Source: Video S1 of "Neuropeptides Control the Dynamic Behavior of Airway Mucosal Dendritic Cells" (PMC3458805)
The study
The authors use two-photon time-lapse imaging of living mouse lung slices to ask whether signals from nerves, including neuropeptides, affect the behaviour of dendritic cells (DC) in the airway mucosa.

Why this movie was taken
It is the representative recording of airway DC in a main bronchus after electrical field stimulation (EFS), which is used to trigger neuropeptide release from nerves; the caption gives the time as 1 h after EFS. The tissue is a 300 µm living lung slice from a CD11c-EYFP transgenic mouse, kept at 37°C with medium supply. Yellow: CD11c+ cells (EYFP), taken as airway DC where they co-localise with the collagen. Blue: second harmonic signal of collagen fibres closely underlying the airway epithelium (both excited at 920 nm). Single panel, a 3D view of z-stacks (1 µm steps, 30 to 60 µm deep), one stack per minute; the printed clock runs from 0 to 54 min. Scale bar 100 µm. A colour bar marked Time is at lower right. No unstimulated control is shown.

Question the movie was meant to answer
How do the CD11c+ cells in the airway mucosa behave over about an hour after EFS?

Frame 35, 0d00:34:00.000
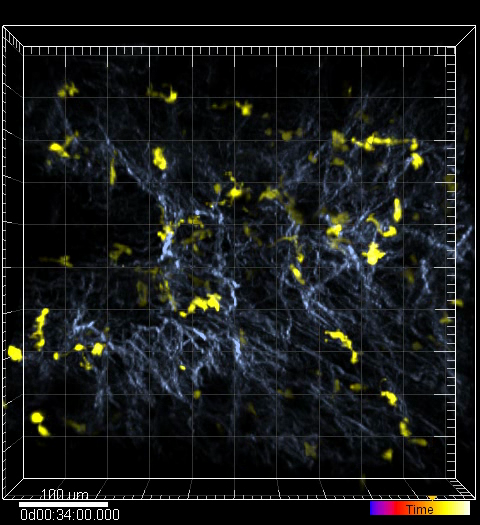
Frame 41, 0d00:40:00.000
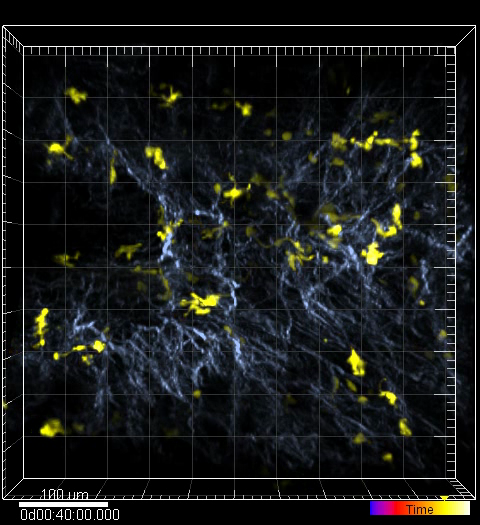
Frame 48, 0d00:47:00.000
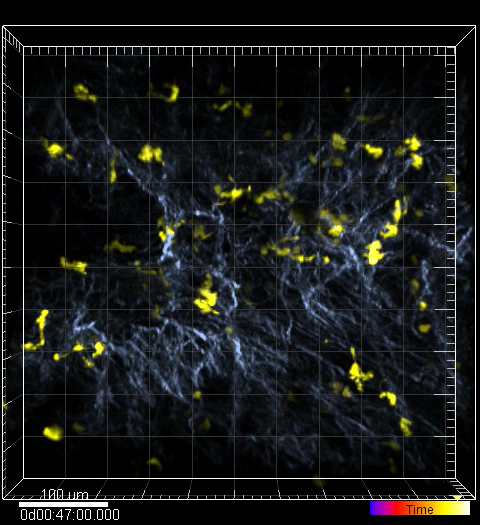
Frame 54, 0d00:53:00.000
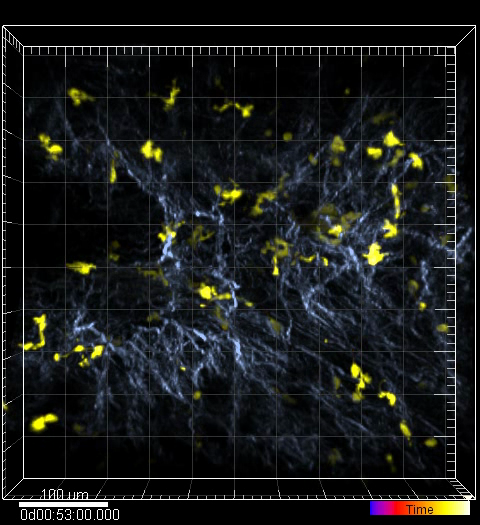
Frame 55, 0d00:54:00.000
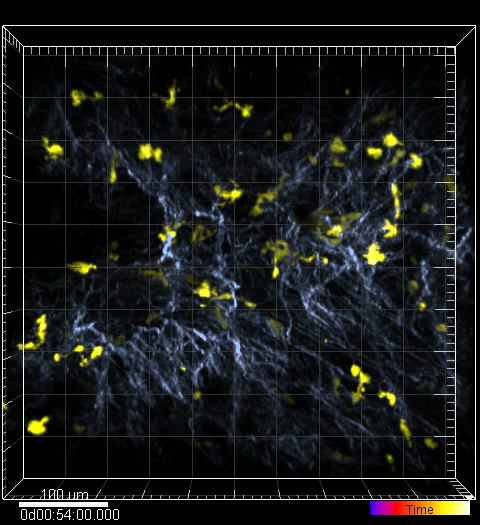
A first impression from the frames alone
A crawling cell leaves an immobile EYFP speck that lasts to the end of the movie. In the frames, the cell has a long tail at 34-35 min. After the tail withdraws, a small bright speck lies where the tail tip had been, from about 37 min. It is visible in the same place relative to the fibres at 41, 44, 47, 50, 52 and 54 min, while the parent cell moves on and branches. Earlier notes mention a possible shed fragment but not that it persists for roughly 17 min. Retraction fibres, migrasome-like bodies and torn-off cytoplasts are known from other migrating cells. Inference: the rear may have stayed stuck to the matrix and snapped, leaving material that could carry antigen or signals. A hidden thin tether, or the top of a deeper resident cell, is also possible.

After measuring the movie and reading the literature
Still speck remains after a cell leaves
A small yellow speck does stay in place after a lung immune cell crawls away, but it did not come from the tail tip when the tail withdrew; it was already at the cell's edge, and whether the cell left it or merely uncovered it cannot be settled from this movie.

What could not be tested comes first: whether the speck is cell material. The movie is a rendered projection in one yellow colour, with no z-stack, second channel or other movie.

A dendritic cell in the lower collagen mesh stays put for about 22 min, then moves about 50 µm. A speck about 3 µm wide remains in 20 of 20 frames 36-55, without fading, about 15 background SD above its surroundings and still to within about 1 px.

The first reader thought that the tail tip stuck and snapped. Timing and place are against that. The tip in frames 32-35 is 9-13 µm from the speck. The speck is nearly free from frame 32 and is a distinct peak with a bridge to the body in frames 23, 29 and 30. It was therefore a part of, or a neighbour to, the cell's edge before the tail withdrew.

How old is it? At that fibre-registered point light never falls below 120 in 55 frames. Of 417 edge pixels that the cell swept in frames 1-31, only 3 never went dark, all at the speck. But in frames 1-22 it stands out as a peak in at most 2 frames, weakly, and over frames 1-12 another place passes the same test. Either a fixed spot under the cell or a foot of the cell held at one point gives this pattern.

A second speck tips the balance a little. At (202,304) the place is dark in frame 1. A cell's arm covers it, pulls away at frames 25-26 and leaves a bead; cells cover it again, and it is nearly free in frames 52-55. I had first used this speck as a case of uncovering a fixed spot; the dark first frame contradicts that. A shift of imaged depth could still hide a speck in frames 1-2, as a third speck at (182,368) comes and goes in long runs.

Both specks lie on ground that cells vacated, only 1.6% of the field. That fits cells leaving them, or cells gathering round debris. Two events cannot separate these.

The paper reports no such specks; all six figures and nearly all the text were looked at, and its tracking ignored objects below 13 µm. Migrasomes and similar bodies left by other leukocytes are known; this would be another cell type, without marker or retraction fibre.

Verdict: persistence confirmed; tail-tip rupture unlikely (about 4%). An older, fixed piece of the cell (about 45%) and an uncovered spot (about 35%) remain open, a deeper cell less likely (about 13%). The cause of attachment and any role in antigen transfer are untested.

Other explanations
1. Fixed spot (debris or autofluorescent granule) that the cell sat on and then uncovered. About 35%. For: never-dark point, 3 of 417 pixels, all at the speck; constant brightness; another still speck at (182,368) is there in frame 1 with no motile cell near. Against: the second speck's place was dark in frame 1, so uncovering does not explain that one; vacated ground is only 1.6% of the field yet holds both specks, unless cells gather at debris.
2. Top of a deeper resident cell or process. About 13%. For: dim deep objects are common; (182,368) drops out for long runs as an edge-of-depth object would, which also means that darkness in frames 1-2 could be a depth effect. Against: small, sharp and constant for 20 frames.
3. Tail tip torn off at 34-37 min, the reader's version. About 4%. Against: speck nearly free by frame 32 and 9-13 µm from the tip.
4. Display or compression artefact. About 3%. Against: about 15 background SD for 20 frames.

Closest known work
PMC11473597 (opened, passages): nearest. Review of migrasomes, which form on retraction fibres, can be deposited along migration tracks in vivo, and are reported for circulating mouse neutrophils and chick monocytes. Same: still material behind moving leukocytes. Differs: no retraction fibre or marker here. Left as new, if real: airway mucosal DC in a lung slice, 2 specks.
PMC12456409 (opened by word search only): dendritic cell rear contraction through galectin-9 and RhoA. Same: DC rear retraction. Differs: no hit for 'left behind', 'fragment' or 'retraction fiber'.
PMC3458805 (opened): source, motility only.
PMC8973892 (title and abstract only): autofluorescent granules disturb microglia imaging; a lead for the fixed-spot rival.
Searches gave no title or abstract reporting airway DC leaving fragments; that is not proof of absence.

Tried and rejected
My first report used the (202,304) speck as proof that fixed spots get uncovered. Checking frames 1-2 showed the place dark, so that argument is withdrawn and the odds changed. Colour difference (yellow minus blue) is stored in 2x2 blocks and could not separate speck from cell; luma was used. Intensity sums before frame 32 include the cell and were not used. The automatic small-object lists (26 late objects) include dim cell parts and were not used as counts of specks. The list of vacated areas also picks up retracting processes and volume-edge cells; only the largest were compared.

